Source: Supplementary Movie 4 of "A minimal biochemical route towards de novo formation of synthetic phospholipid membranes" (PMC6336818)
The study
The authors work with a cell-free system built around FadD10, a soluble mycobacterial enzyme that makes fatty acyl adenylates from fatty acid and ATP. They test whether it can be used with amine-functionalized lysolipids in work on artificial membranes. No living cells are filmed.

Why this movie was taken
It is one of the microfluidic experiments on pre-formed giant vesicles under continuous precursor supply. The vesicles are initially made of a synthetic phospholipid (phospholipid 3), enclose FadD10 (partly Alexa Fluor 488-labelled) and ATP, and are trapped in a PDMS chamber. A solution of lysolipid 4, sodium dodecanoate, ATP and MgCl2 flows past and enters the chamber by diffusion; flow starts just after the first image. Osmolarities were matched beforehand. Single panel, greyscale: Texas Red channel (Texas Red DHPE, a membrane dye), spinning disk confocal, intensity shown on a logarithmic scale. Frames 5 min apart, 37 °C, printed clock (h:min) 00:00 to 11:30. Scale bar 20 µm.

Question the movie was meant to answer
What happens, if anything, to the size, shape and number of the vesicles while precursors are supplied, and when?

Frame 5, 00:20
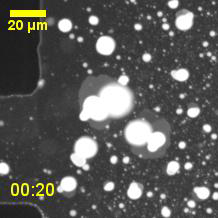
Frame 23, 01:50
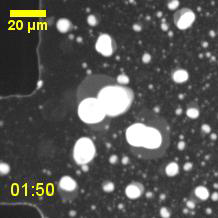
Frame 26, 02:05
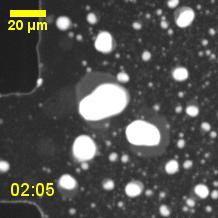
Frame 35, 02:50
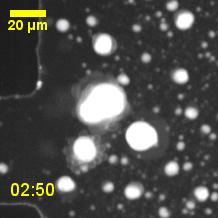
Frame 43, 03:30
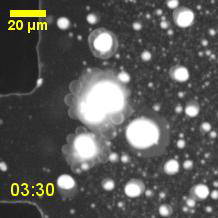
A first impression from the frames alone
Flat faint patches may be the birthplace of the later thin-walled compartments. The notes treat the patches mostly as inert surface sheets. Around the largest vesicle, the patch edge becomes scalloped by 02:35, and the patch is no longer distinct by 03:15, when rings occupy its place. The second-largest keeps its uniform patch for hours and raises no foam. Its first rimmed compartment then appears at about 05:50 to 06:30 where the upper part of its patch had been, and the remaining lower patch gains a rim. The top vesicle's crescent is followed by its complete shell. A plausible process is that thin, surface-adhered membrane gains area, buckles off the surface and fills, while the dense body unpacks later. The match in place is seen; conversion of patch to lobe is inferred.

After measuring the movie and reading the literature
Flat membrane skirts mostly do not become lobes
Fed artificial vesicles first spread faint flat skirts, and thin-walled bubbles later appear on the same ground, but in three of the four bubble-bearing vesicles followed they also appear on sides with no visible skirt, so the skirts are at most one local source.

The tests that would decide whether skirt membrane becomes lobe membrane (height, or a bleached spot) cannot be run on this single-plane movie. What follows is about place and time.

When the feed starts, bright vesicles put out faint, uniform, sharp-edged skirts, probably thin membrane adhered to the glass (inferred). The first reader asked whether these become the later thin-walled compartments.

The match in place is real in part. The largest vesicle's left skirt margin turns into a scalloped overlay at frames 28-31, and rings cover the skirt by 38-40. Its earliest skirt sectors foam 2-4 frames before its skirt-free lower right. In Supplementary Movie 5, one of three reacting comparison movies, rings appear inside a faint patch. The second vesicle's lower skirt edge and the top vesicle's crescent gain rims, and two smaller vesicles seem by eye to do the same.

Other evidence points elsewhere. In three of four lobe-bearing vesicles, compartments or shell appear on sides with no resolved skirt. The left vesicle foams at frames 30-31, around sides with only glow-wide margins. The top vesicle's shell expands first away from its crescent, though focus drift weakens that timing. The second vesicle's upper compartment, the reader's clearest case, begins only after the bright body swings across the skirt between frames 68 and 69; a thin wall then separates from that body lobe. Its lower rim never inflates, and a bottom-left vesicle's skirt simply fades. In the unreactive control, skirts form without foam. So a skirt is not sufficient, and the left vesicle suggests it is not needed, unless a skirt narrower than about 3 µm is hidden by glow.

Focus drifts to frame 37 and resets near 41, just as the largest vesicle's skirt is lost.

The account I favour, at about 0.55, is that multilamellar bodies shed thin walls mainly from their own edge, often above a neighbouring skirt. Direct separation from the body is seen in one vesicle of four; the paper's osmotic-swelling images show similar peeling. Lifting of skirt edges remains possible as a minor, local source.

The paper prints this field, skirts included, in SI Fig. 14b, and no passage found discusses them. Spreading of multilamellar reservoirs, and compartments arising from surface membrane, are reviewed in PMC8399221, without lipid synthesis. At most this is a new setting for a known behaviour.

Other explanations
1. Skirt membrane lifts locally at its free edge and adds some lobes: about 0.3 as a real contribution. For: V1 left margin (frames 28-31), S5 rings (frames 30-38), and V1's slightly earlier skirt sectors. Against: V2's rim never inflates, V5's skirt fades, V3 foams without a resolved skirt. As the general source it is unlikely (about 0.1).
2. Focus and display: sharpness drops to frame 37 and resets near 41, so V1's patch loss and V4's side-to-side delay may partly be defocus and glow. It does not explain V2's patch staying visible in the same frames or V3's onset at 28-31. About 0.1 as the main cause.
3. Hidden skirts under V3 and V1's skirt-free side: not excluded below about 2-3.5 µm of glow. SI Fig. 14b shows a grey lobe within V3's contour at 105 min; it is much brighter (225-245) than the faint patches (about 80-100).

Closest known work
Nearest opened: PMC8399221 (passages), a review. Multilamellar reservoirs spread on solid surfaces as flat bilayers or double bilayers; remnants of surface membrane form nanotubes that swell into compartments. Same: flat sheet from a multilamellar body, and compartments from surface membrane. Differs: no lipid synthesis or feeding; its rupture and nanotube steps are not resolved here. Left as new: only the possibility that a skirt edge lifts during lipid feeding, which is untested.
PMC6336818 (opened; source): pictures the patches in SI Fig. 14b, no discussion found.
PMC6336860 (not opened; abstract): giant vesicles grow and bud by in situ phospholipid synthesis.
PMC10598287 (not opened; abstract): lysolipid asymmetry drives budding from liposomes.

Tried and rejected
Local texture in the patch as a sign of buckling: in S5 no step when rings become visible (about 5-6 throughout), so it missed the case seen by eye and counts neither way. V1 fixed-point trace: contaminated by the moving body. Polar onset map: neighbours contaminate V2 90-200° and V3 0-90° and 270-360°, beads may affect V3 240-270°; not used. First V4 polar analysis used a wrong centre and was redone. My first draft said V1's skirt-free side foamed at the same time as its skirt sectors and counted 180-210° as skirt; both are corrected here. Two literature searches were refused at the call limit, so the novelty search is incomplete, and no further test could be run at revision.

